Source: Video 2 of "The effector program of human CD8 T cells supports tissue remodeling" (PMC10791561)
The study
The authors activate human CD8 T cells in several culture systems and test what the cells, or the medium they have conditioned, do to other cell types, including epithelial cells, fibroblasts, tumor spheroids and organoids.

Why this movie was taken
It is the coculture condition of an organoid assay; a separate movie shows organoids alone. Human extrahepatic cholangiocyte organoids (ECOs), grown from gallbladder tissue, were dissociated and mixed at 20 organoids per 10,000 activated CD8 T cells from human blood. The mix was set in a 25 µl Matrigel dome in a 48-well plate, in organoid medium with growth factors but no added EGF, plus IL-2. Cells are unmodified; which T cell donor is shown is not stated. Single bright-field panel, merged z-stacks, no fluorescent marker. Scans were scheduled every 8 h for 5 days; the printed clock runs from 0d 0h 0m to 5d 0h 0m. Printed field size 5.88 x 5.63 mm; the scale bar is in mm, its end label hard to read.

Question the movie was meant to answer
What happens to dissociated organoid material, in number and size of organoids, when cultured with activated CD8 T cells?

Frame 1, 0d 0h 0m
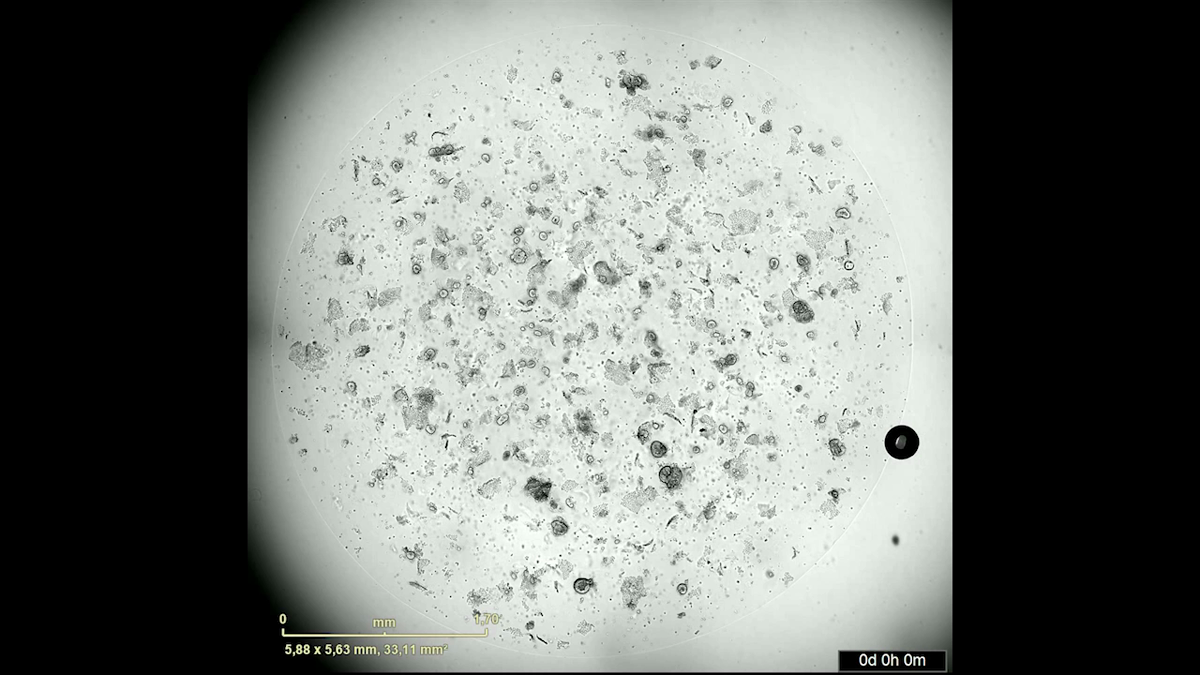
Cholangiocytes, the epithelial cells lining the bile ducts and gallbladder, have been broken out of their organoids and must now rebuild them beside activated CD8 T cells. In other epithelial cysts, such as those of kidney cells, laminin-rich Matrigel promotes early polarity around a single lumen [PMC6923240], and it probably does so here. Fragments fold and seal around a lumen, then enlarge as cells divide and ion transport draws fluid inside.

EGFR ligands promote bile-duct organoid growth [PMC12520223], but EGF has not been added here, while IL-2 sustains the T cells. The coculture therefore asks whether T cells hinder the epithelium, for instance through cytotoxic contact or IFN-γ and TNF, or help it, perhaps by supplying growth factors such as EGFR ligands.

At time zero the epithelium is mostly disassembled. Flat, ragged sheets with a grainy cellular texture, some seen edge-on as dark slivers, are probably pieces of torn organoid wall. Among them, many small rings, mostly under about 100 µm, appear to be closed or resealed cysts, and a few denser bodies near 200 µm seem to have survived or collapsed during dissociation. The many fine dots throughout the dome are probably mostly T cells, because the dome with organoids alone has only about a fifth as many; the rest would be single cholangiocytes and debris. The merged depth cannot establish contact with the epithelium.

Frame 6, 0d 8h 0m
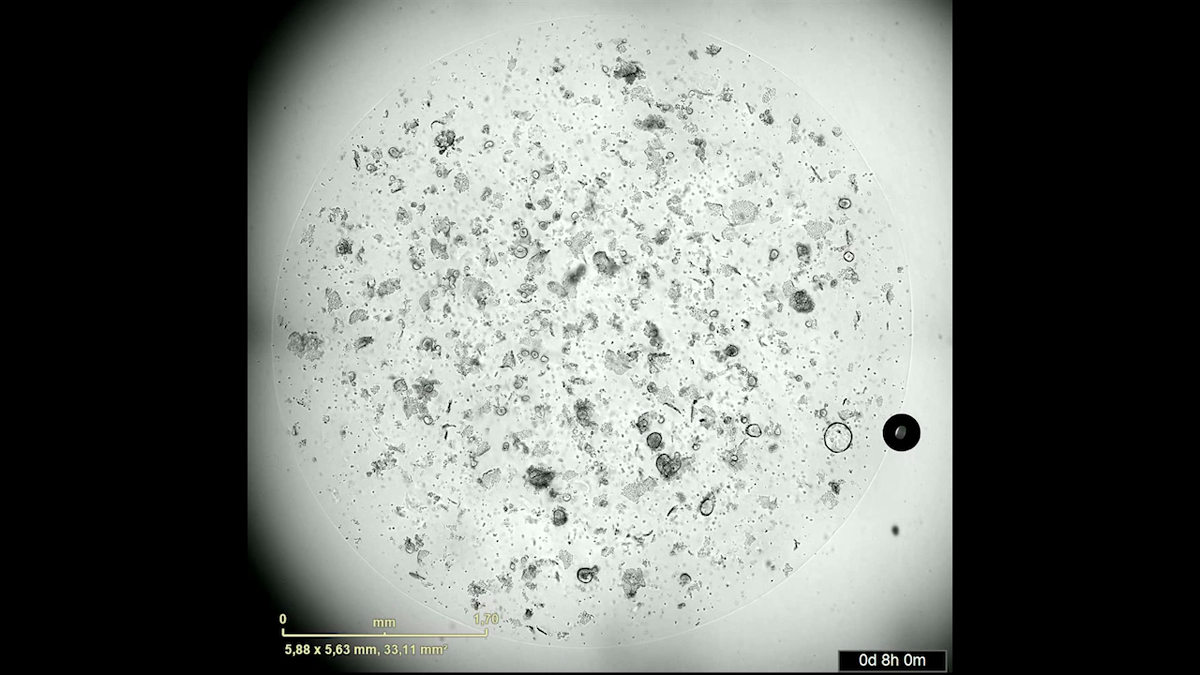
Some epithelial fragments have already resealed and begun to inflate. The clearest case is near the dome's edge beside the air bubble, where a dark, folded body roughly 130 µm across has become a clear, thin-walled cyst of about 230 µm. A wedge-like piece and a ragged clump nearby have also become smaller hollow rings. Eight hours is probably too short for division to explain this much enlargement. More likely, a continuous wall trapped fluid driven in by ion transport, and the pressure unfolded and stretched existing epithelium. In human gallbladder organoids full swelling needs chloride, but organoids lacking functional CFTR still swell, so other routes, including between the cells, may contribute [PMC9171199].

This response is uneven. Most sheets remain flat and ragged, probably because they have not sealed or are no longer viable, and one large dense body has become grainier and lost its internal outlines, suggesting collapse or damage. The T cells have not caused widespread early destruction. In the dome with organoids alone no fragment has ballooned comparably by this time, but a few early cysts in one dome are too little to show that T cells aid the swelling.

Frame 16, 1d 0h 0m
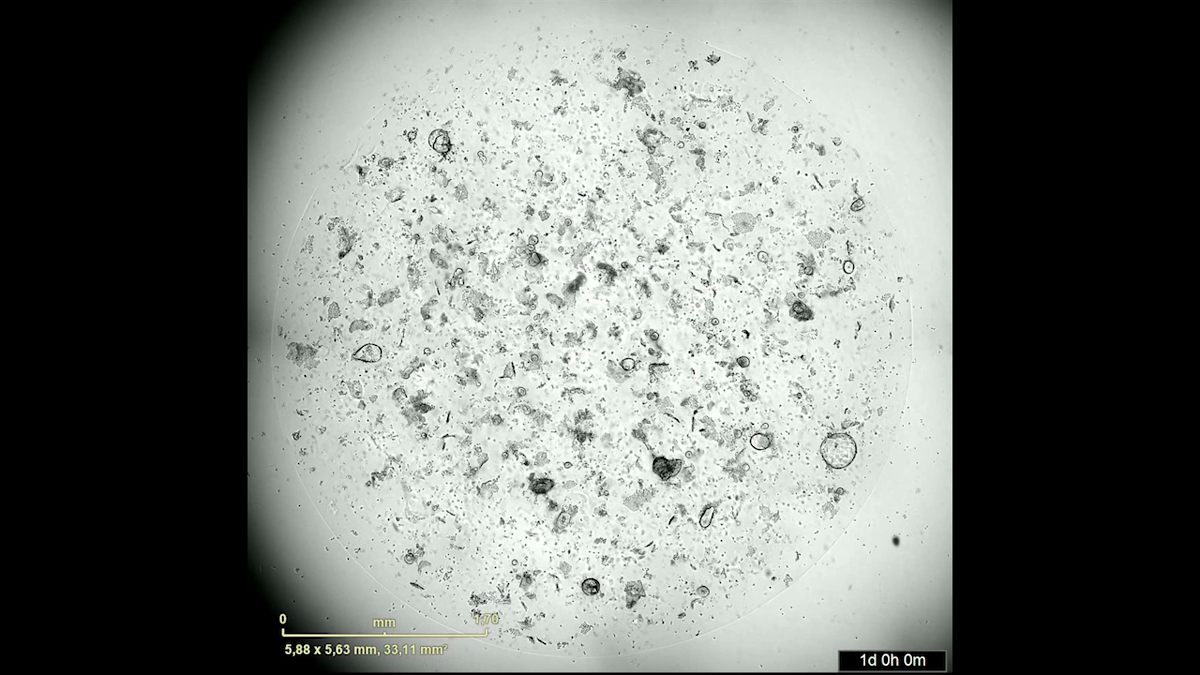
More fragments have closed into hollow epithelium, and some cysts are entering larger growth, so the T cells have not blocked reassembly by one day. The large cyst near the dome's edge held at about 230 µm until 16 h, then reached roughly 300 µm by 24 h. That pause suggests pressure release or wall remodelling before fluid secretion resumed, perhaps now helped by cell division. A dark flat piece on the opposite side became a boxy ring, then a teardrop cyst about 240 µm long, while a ragged clump became a multi-chambered cyst, probably several lumens sealed side by side.

Not all inflation holds: a round cyst moved against its folded neighbour, and both now appear as one dark, compact body, by fusion, collapse or overlap in depth. The grainy body I suspected had collapsed shows curved walls again, so some of its epithelium may be viable.

Fine dots seem more numerous toward and beyond the dome margin, probably including motile, perhaps dividing T cells.

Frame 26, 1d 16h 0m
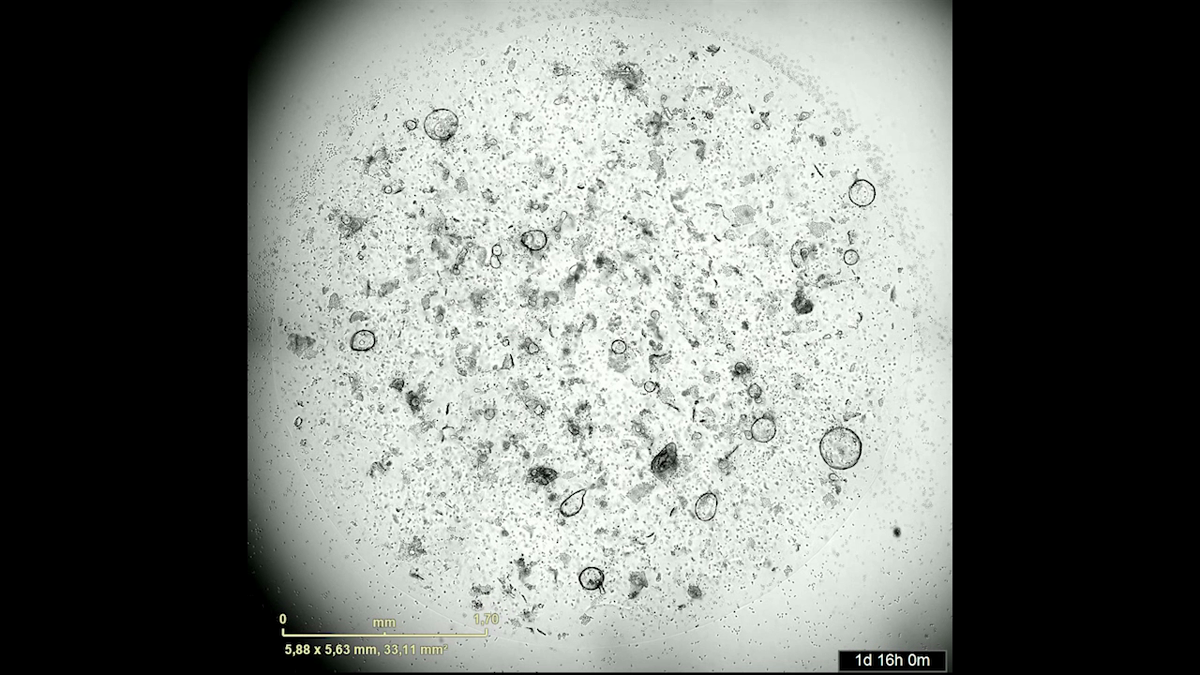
The epithelium is now in a growth phase: more fragments hold a sealed lumen, and several cysts have passed 200 µm. The multi-chambered cyst rounded up by 32 h and is now a single outline about 280 µm across, probably because its internal walls gave way and the lumens joined. A cluster of small rings near the centre stayed small until 32 h, then yielded a cyst of about 200 µm, by similar merging or rapid filling of one member. Another cyst flattened to a spindle at 32 h and reinflated into a teardrop by 40 h, suggesting that a leak or rupture can be resealed.

The largest cyst grew only from about 300 to 350 µm, but that needs roughly a third more wall area, from cell division, stretching, or both. Dense bodies and many flat sheets still have not opened.

Fine dots are clearly more numerous, including outside the dome, consistent with IL-2-supported T cells dividing and migrating out. Their increase alongside expanding cysts argues against widespread killing, but does not show that they drive the growth.

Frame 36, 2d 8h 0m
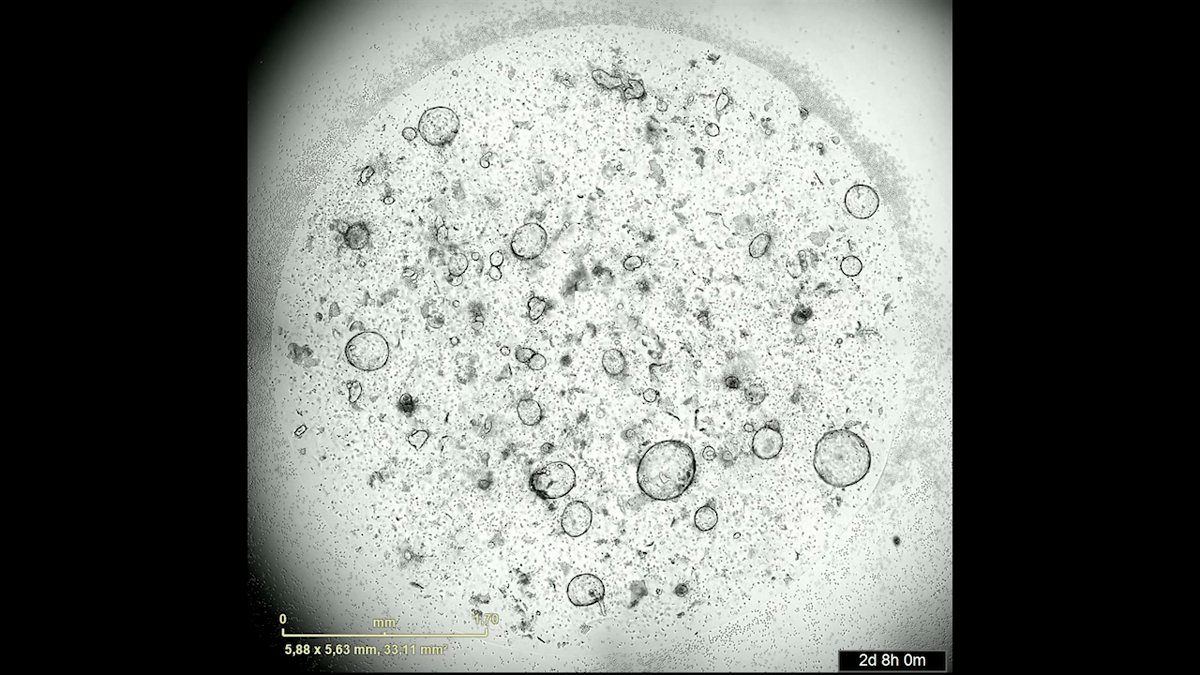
The organoids are expanding on two timescales: stored epithelium unfolds quickly, while existing cysts grow more steadily. A dense, folded body below the dome's centre stayed closed through 48 h, then became a smooth cyst of about 480 µm within 8 h. That is too fast for division alone, so its folds probably held spare wall that opened once secreted fluid filled a sealed lumen. Its neighbour put out a clear lobe by 48 h, now about 370 µm with a dark, still-folded cap. Dense bodies were therefore not all lost, as I had feared.

The largest earlier cyst grew from about 350 to 470 µm, nearly doubling its wall area, probably by division plus stretching. One oval cyst only rounded up at about 200 µm, so filling is not uniform.

Fine dots now form a thick band outside the dome margin, consistent with T cells multiplying and accumulating there; the dome with organoids alone has no such band. Epithelial growth continues despite them. In that T-cell-free dome only a few cysts have opened by this time, and many fragments are spreading as flat sheets, so T cells probably favour closed, inflating epithelium over spreading, though this compares only one dome of each kind.

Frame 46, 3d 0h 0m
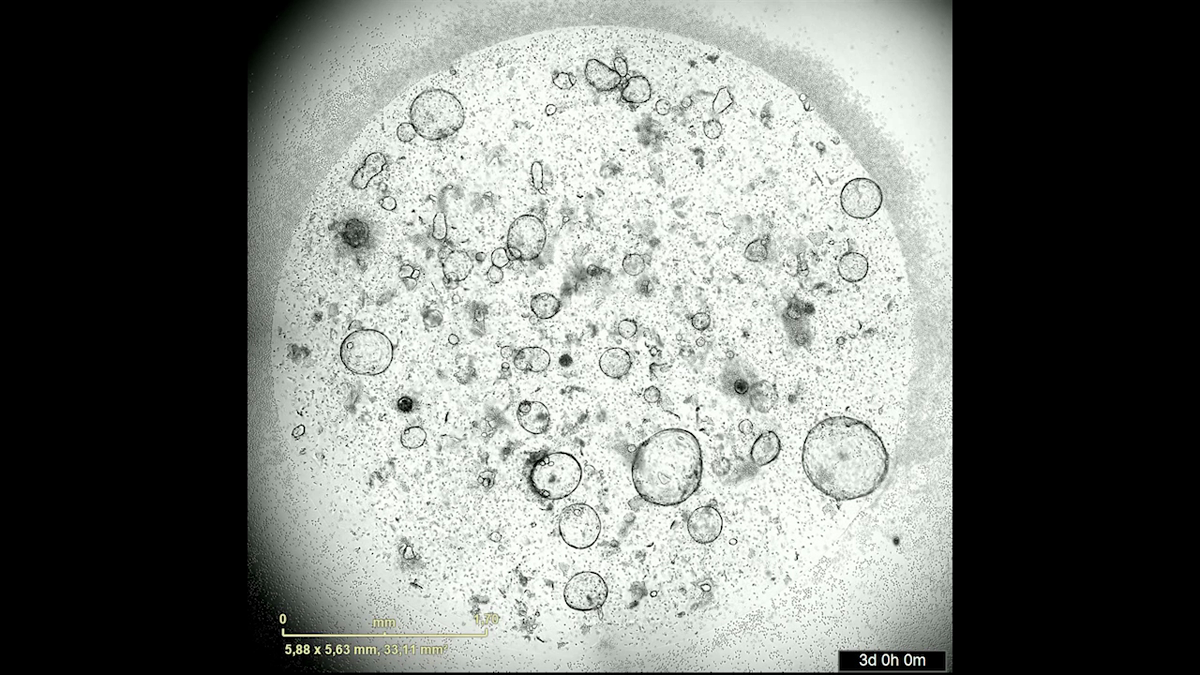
The cysts are growing by pumping in fluid, and some leak and refill. The cyst that unfolded below the dome's centre shrank from about 480 to 360 µm by 64 h, losing over half its volume as its wall thickened and wrinkled, then reached about 600 µm by 72 h. Its wall probably tore or a junction opened, releasing pressure; surviving cells resealed it and resumed secretion. Its smaller neighbour swelled to about 340 µm, then deflated into a thick-walled oval. T-cell injury need not be the cause: the main cyst in the dome with organoids alone also fell from about 370 to 280 µm between 40 and 48 h and refilled to about 480 µm by 56 h, and pancreas and cholangiocarcinoma organoids oscillate in size as well [PMC7903752].

The largest cyst grew from about 470 to 710 µm. Its wall area more than doubled in 16 h, probably too fast for division alone, so stretching likely contributed. Smaller fragments are also opening, and the ragged cluster near the dome's top, which had begun to open by 48 h, is now three adjoining sacs.

A few dense bodies remain closed, and grainy halos have spread around some, possibly T cells, shed epithelium or defocused tissue. T cells still fringe the dome without visibly curbing growth.

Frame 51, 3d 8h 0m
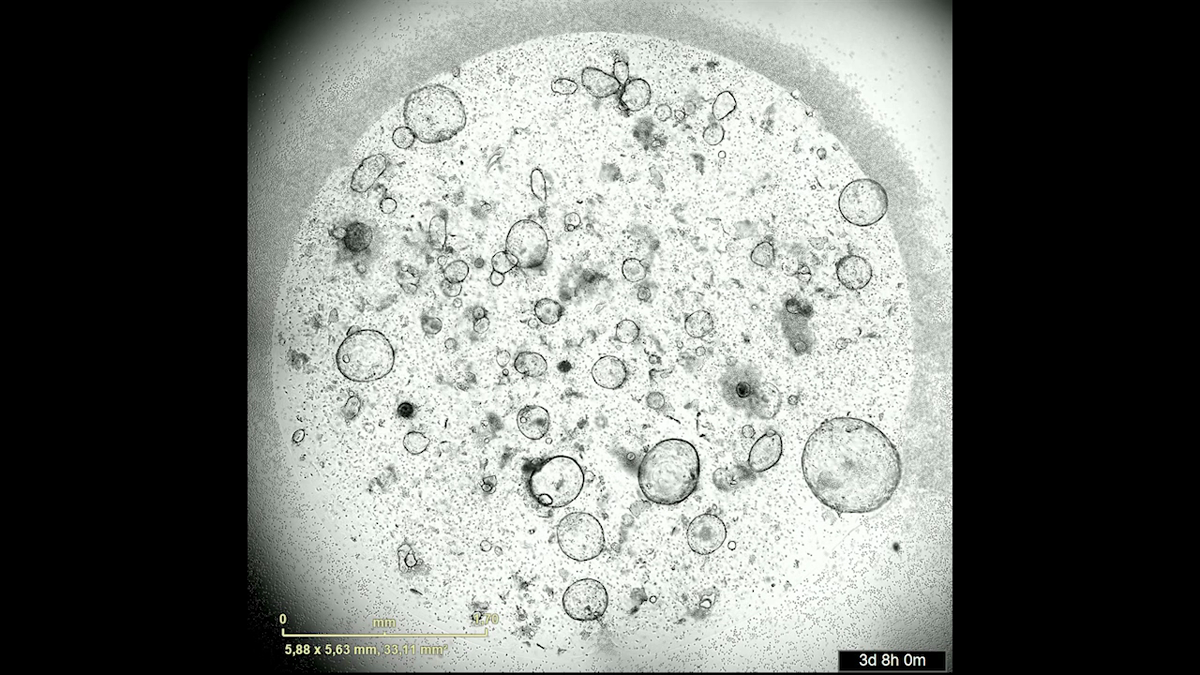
The sealed epithelium is still filling, but each cyst's size depends on the balance between secretion and leak. The largest grew from about 710 to 830 µm, enclosing over half as much fluid again, and several others enlarged by 10-20% in diameter. Its wall needed roughly a third more area in 8 h, so stretching probably supplied much of this alongside division.

By contrast, the cyst that had deflated and refilled below the dome's centre shrank again, from about 610 to 530 µm, losing around a third of its volume. Its outline stayed smooth and its wall darkened, suggesting a slow leak or partial release and elastic recoil rather than collapse. The lobed neighbour expanded slightly as its dark cap shrank, consistent with folded wall being drawn into the cyst. Nearby, the thick-walled oval is refilling, and a waisted cyst near the margin has rounded out.

Dense, closed bodies persist. T cells probably still form the peripheral band, without widespread epithelial loss.

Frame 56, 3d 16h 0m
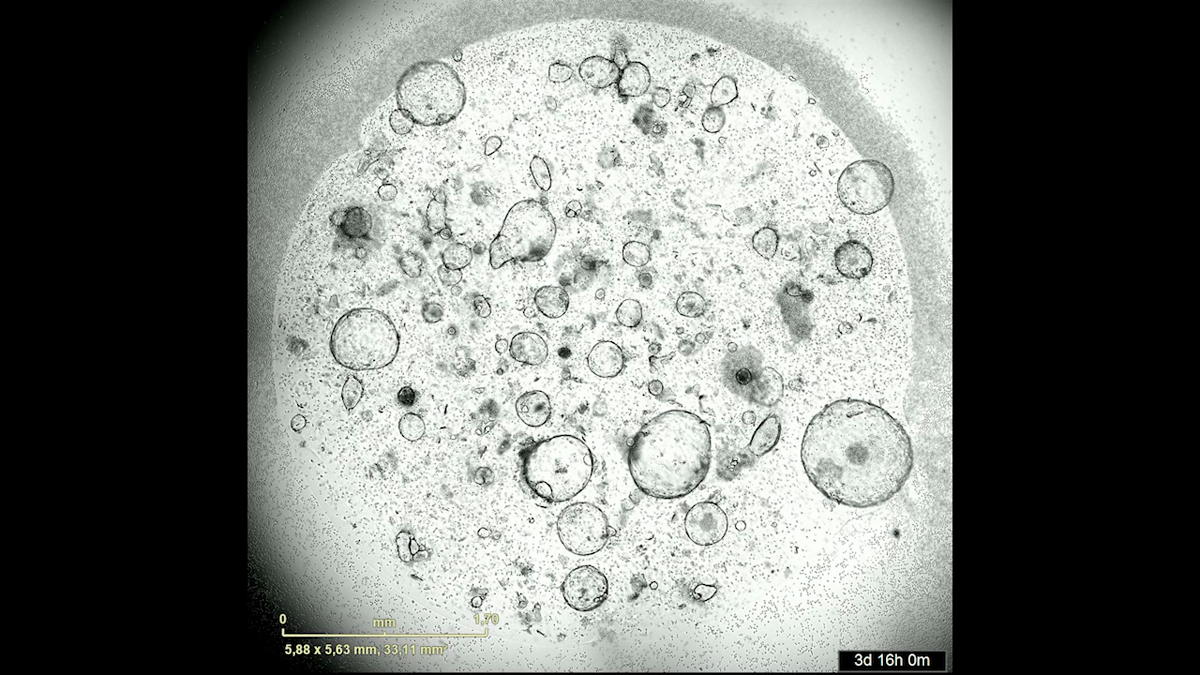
The epithelium is again filling faster than it leaks, and neighbouring cysts are joining. The cyst below the dome's centre that had shrunk to about 530 µm has rebounded to about 700 µm, more than doubling its volume in 8 h. Its wall must therefore have resealed, with recoiled epithelium re-stretching. The lobed neighbour grew from about 440 to 560 µm and the largest cyst from about 830 to 920 µm.

Above the centre, an oval cyst and two small adjoining rings have become one pear-shaped cyst about 580 µm tall. The touching walls probably broke down and their lumens connected, so organoid number can fall while size rises.

Losses are local: near the margin, an oval cyst about 300 µm long has collapsed into wrinkled shreds, and a small sac in the top cluster has lost its clear outline. Rupture under pressure or T-cell injury could explain either. Dense bodies remain closed, and fine dots, probably including T cells, persist without widespread epithelial loss.

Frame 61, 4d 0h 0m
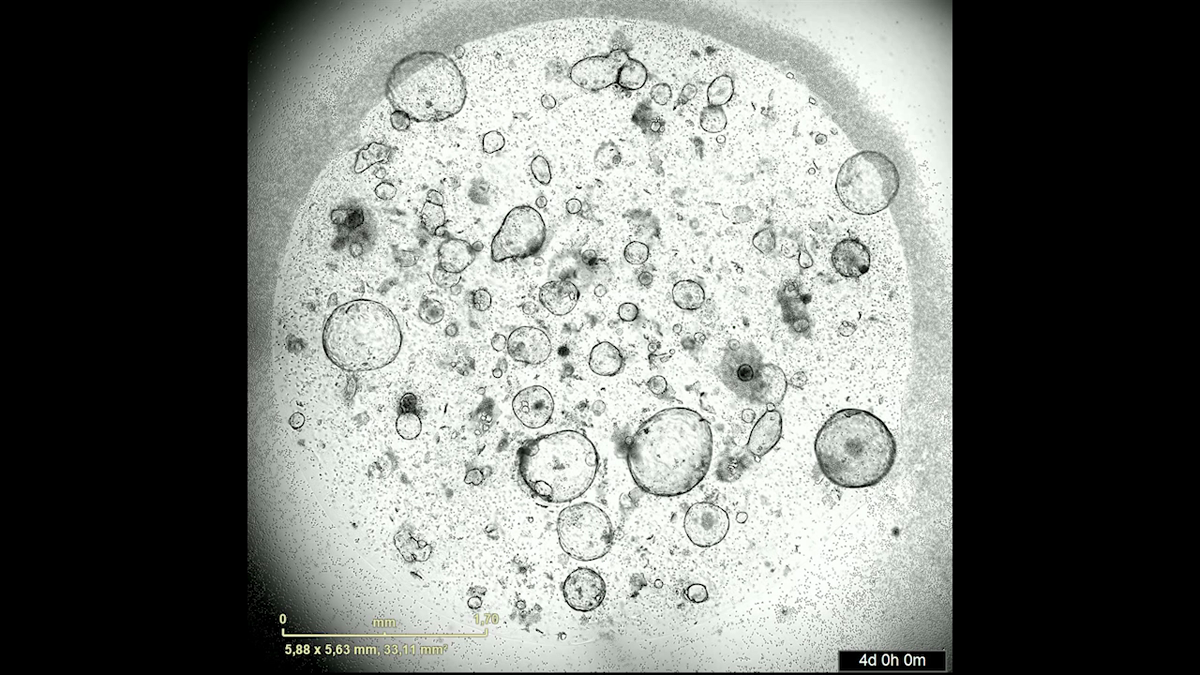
The sealed epithelium is still secreting, but now the biggest cyst has lost pressure. It shrank from about 920 to 660 µm, shedding roughly 60% of its volume, yet it stayed round and smooth while its wall became darker and thicker-looking. That fits a tear or opened junction that released fluid, letting the stretched wall recoil, and it suggests that much of the earlier enlargement was stretch. The pear-shaped cyst also contracted, from about 580 to 470 µm. Medium osmolarity is an unlikely cause, because other cysts filled: two on the opposite side grew from about 560 to between 610 and 640 µm and the lobed one from about 560 to 640 µm, while the one below the centre held at 700 µm.

Near the dome's top, the small sac that had lost its outline now shares one outline with the larger sac beside it, and a thick partition separates them from the third. Their lumens have probably joined, so that fading was part of a merger.

The margin cyst I counted as lost is again an irregular sac, so some of its epithelium probably survived and resealed. Elsewhere, a spindle-shaped cyst has crumpled. T-cell injury could contribute, but the main cyst in the dome with organoids alone deflated between 80 and 88 h too, and nothing shows general killing.

